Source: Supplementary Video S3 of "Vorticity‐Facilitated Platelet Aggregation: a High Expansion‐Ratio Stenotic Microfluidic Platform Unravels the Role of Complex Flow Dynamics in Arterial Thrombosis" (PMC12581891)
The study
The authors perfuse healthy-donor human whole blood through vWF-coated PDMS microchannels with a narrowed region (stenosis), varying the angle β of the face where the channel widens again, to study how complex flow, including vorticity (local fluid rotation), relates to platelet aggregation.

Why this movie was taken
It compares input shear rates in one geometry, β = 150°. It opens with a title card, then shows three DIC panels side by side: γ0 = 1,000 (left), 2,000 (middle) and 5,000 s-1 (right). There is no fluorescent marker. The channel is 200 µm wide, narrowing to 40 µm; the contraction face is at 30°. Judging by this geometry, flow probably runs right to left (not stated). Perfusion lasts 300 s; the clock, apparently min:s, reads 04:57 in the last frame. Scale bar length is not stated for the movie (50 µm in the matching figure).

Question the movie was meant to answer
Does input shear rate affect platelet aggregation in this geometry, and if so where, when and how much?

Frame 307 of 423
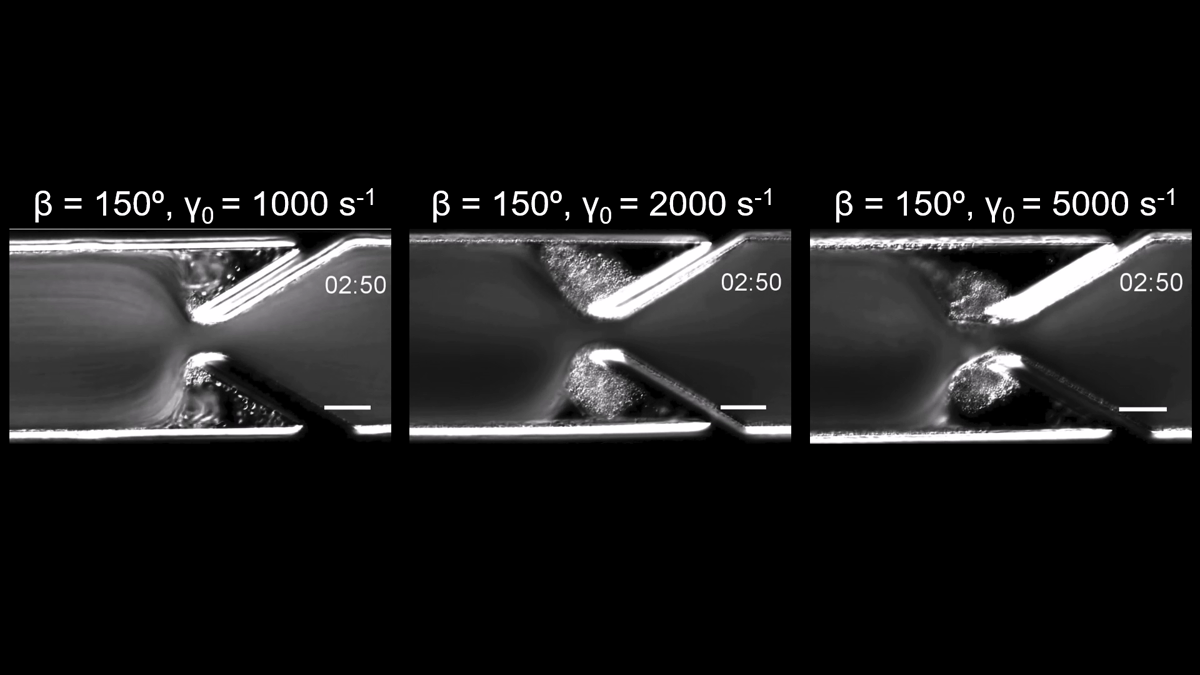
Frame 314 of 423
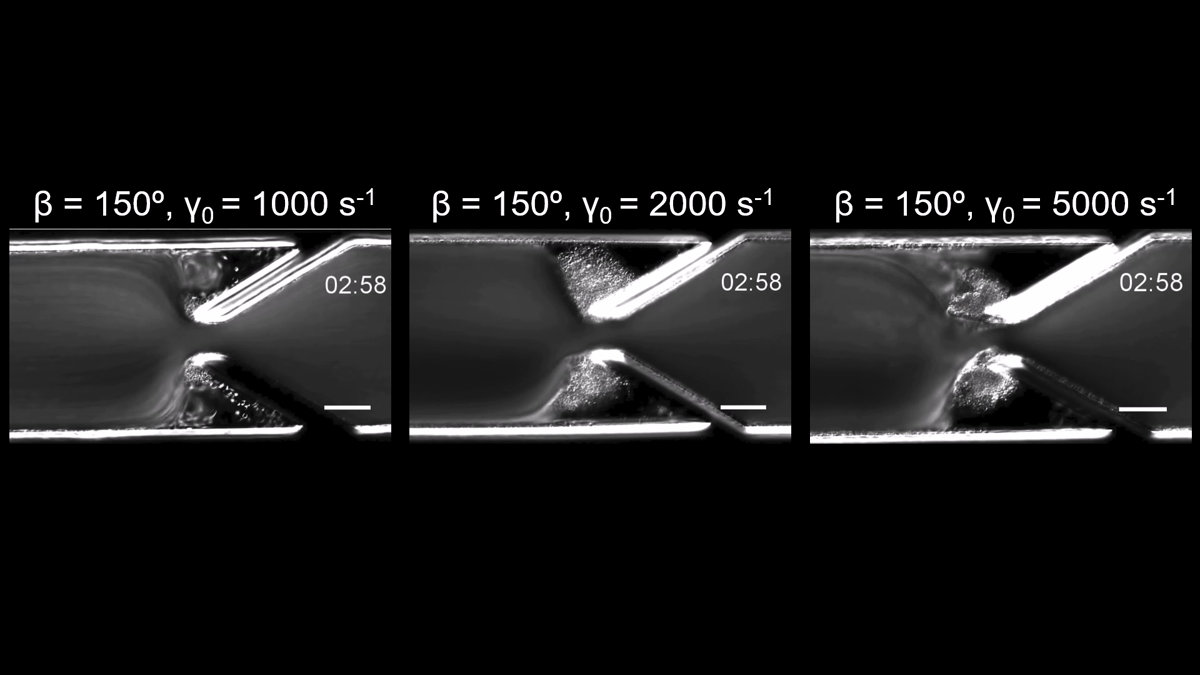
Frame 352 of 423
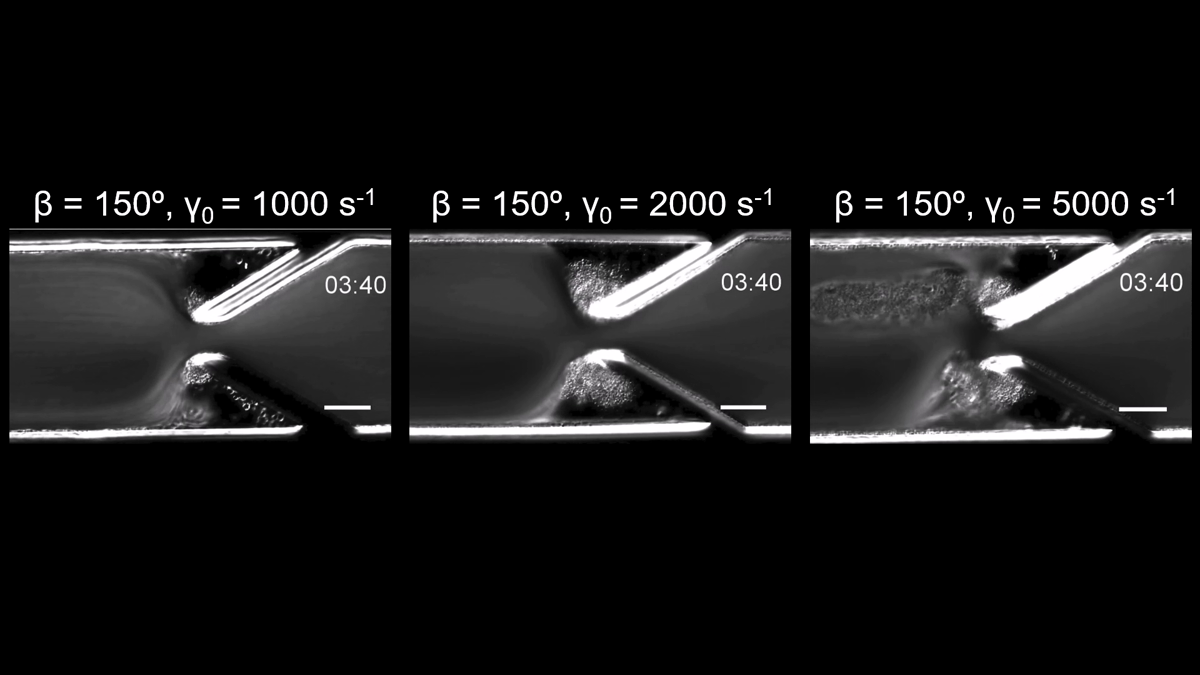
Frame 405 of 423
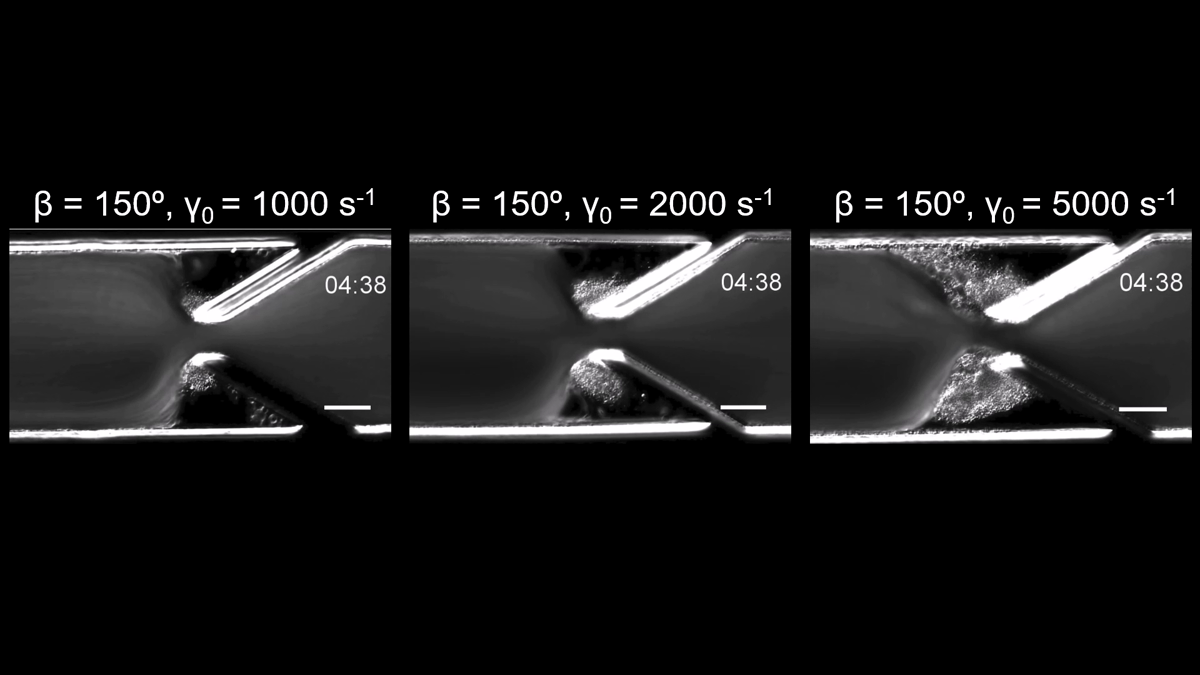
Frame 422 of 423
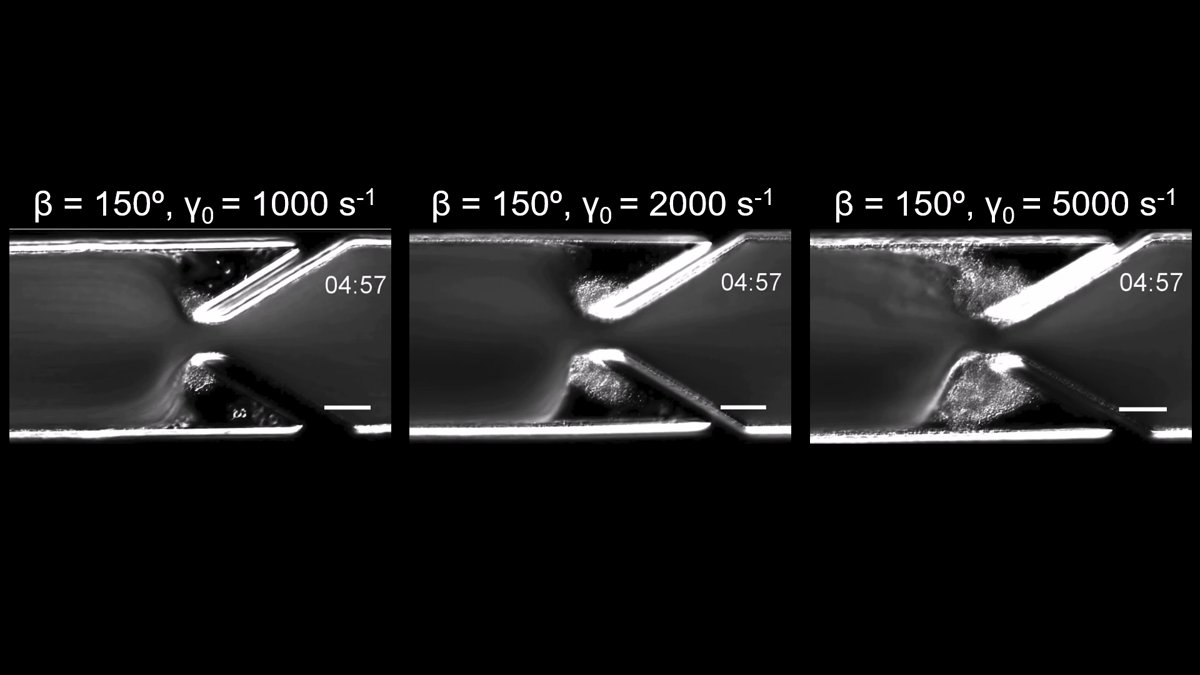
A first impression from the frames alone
At 2,000 s-1 the aggregates shrink mostly from the sheltered side, and visible red-cell eddies reappear in the freed space. Seen: the aggregates were large to about 02:50. One then loses much of its depth between 03:49 and 04:38. The other has a loose granular tail toward the corner at 04:02, scattered grains there at 04:16, and a compact rounded clump with a red-cell swirl between it and the side wall by 04:29. The jet-facing border and the attachment at the lip tip change less. Erosion by the jet alone should remove mainly the exposed face. Inference: a recirculating eddy may erode the loose rear, or platelets bound only by short-lived GPIbα-vWF bonds may disaggregate there. Vorticity could then remove aggregate as well as help build it. Contraction is an alternative, but the grains do not look clearly more crowded as the area falls. It is also unclear whether the eddy causes the loss or only fills the space left behind.

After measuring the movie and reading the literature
Platelet clumps shed from their sheltered side
In one blood-flow run at 2,000 per second, both platelet clumps behind a narrowing shrank by about half to two thirds, retreating more on the side turned away from the jet, but a second run lost more from the jet side, and whether the swirling blood caused any of this was not tested.

Platelet aggregates in this device hang from the lip of the narrowing and grow into the pocket behind it. The first reader saw both aggregates at 2,000 s-1 shrink from the pocket side and suggested that the eddy removes what it helped build. The tests that this cause needs, labelled platelets, local shear, depth and a changed eddy, cannot be run on these movies.

The shrinkage and its side are seen in this run. All three losses, in two aggregates, had the larger retreat on the pocket side. The upper aggregate falls from about 3,530 to 1,050 px between frames 300 and 405; between 361 and 405 its jet face retreats about 2 px and its pocket face about 14. The lower aggregate first loses about 21 px on the pocket side with a fixed jet border, regrows, then loses 8 px there against 5.5 on the jet side, which is only mildly one-sided. The largest losses precede the stated window. Drift and focus are steady. Grains leave the rear, and detected grains fall while their spacing holds, which argues against contraction, although the spacing test is coarse.

The side does not hold across runs. In Video S2 both measured losses of the lower aggregate are larger on the jet side (x 154.6 to 179.0, then 165.9 to 181.1). The rear stays nearly fixed in the first and retreats about 10 px in the second. The overall count is 3 of 5 losses, in 1 of 2 runs. Video S1 was not split by side; its upper aggregate has no clear late loss and its lower dips late. File s003 repeats the main movie. Other shear rates and angles were not measured.

The eddy test is inconclusive. A swirl precedes the grain scatter at 385-386, and the lower aggregate grew during 340-361 with no visible swirl. But it also grew during 320-340 and 400-420 with swirl present, and the upper lost 681 px during 361-382 without it. Clear plasma eddies would not be seen.

The simplest reading is that loosely held outer material sheds wherever it has grown, while a lip remnant stays. This is inferred. Figure 3F plots the mean late dip; the passages read do not discuss shedding or its side, and Figures 2 and 4 were not opened. The nearest outside paper simulates reversible vWF-platelet aggregates that dissociate in slow flow. What is left as new is a one-run observation of modest interest.

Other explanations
1) The eddy erodes the rear (about 15%). For: a swirl appears at frame 384, before rear grains scatter at 385-386, with moving grains at its edge; the lower clump lost 746 px over 382-400 with swirl in 33% of frames, and gained 595 px over 340-361 with swirl in none. Against: the lower clump also gained 222 px over 320-340 with swirl in 30% and 211 px over 400-420 with 50%; the upper lost 681 px over 361-382 with none. Mean 5-frame change in the lower clump was +158 px with swirl and -115 px without, and loss led swirl by about 6 frames (r = 0.34), but both include frames where the swirl entered the mask. An eddy of clear plasma would be invisible. The test is inconclusive.
2) vWF-GPIb bonds dissociate in the low-shear pocket (about 15%, can overlap). For: a check. Against: S2 losses are larger on the jet side, and regrowth occurs at the same place.
3) Contraction (about 5%). Against: detected grains fall, spacing does not shrink, debris leaves; the spacing test is coarse.
4) Jet tearing (about 5% as the main cause here). Fits 311-312 and the S2 losses, not the gradual upper loss in the stated window.
5) Drift, focus change or splice: rejected. Material moving out of the image plane is not excluded.

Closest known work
PMC12581891 (source, opened in part): plots the mean late dip; its side and mode were not found in the passages read.
PMC12687593 (nearest outside paper, opened at passages): simulations in which vWF-platelet aggregates form at high wall shear and dissociate reversibly in low shear, citing in vitro reversibility when flow falls. Same: repeated formation and loss. Differs: free-flowing aggregates, no stenosis or anchored clump.
PMC8745592 (opened at passages): fibrin-free aggregates disaggregate when Syk, ADP or TxA2 signalling is blocked. Same: loss of loosely packed platelets under flow. Differs: collagen or plaque, inhibitor-driven, no vortex; vehicle had only a minor effect.
PMC6416331, PMC7224566 (abstracts only, not opened): aggregate contraction; model of emboli release.
Left as new: a direct view, in one run, of larger pocket-side than jet-side retreat in post-stenotic aggregates. Six searches of titles and abstracts found no report of it.

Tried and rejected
A first texture mask caught the bright jet rim and lip; replaced by a finer-scale mask without the lip. Frame-399 and frame-414 area drops coincide with swirl contamination. Swirl-loss correlations are weak (at most 0.34) and the frames are not independent. Grain spacing is a weak packing test. The S1 mask uses brightness only and cannot separate the borders. My first draft said the rear of the S2 aggregate stayed nearly fixed in both losses and counted S1 as a negative for sidedness; the first holds only for loss one, and S1 was not split, so both are corrected.

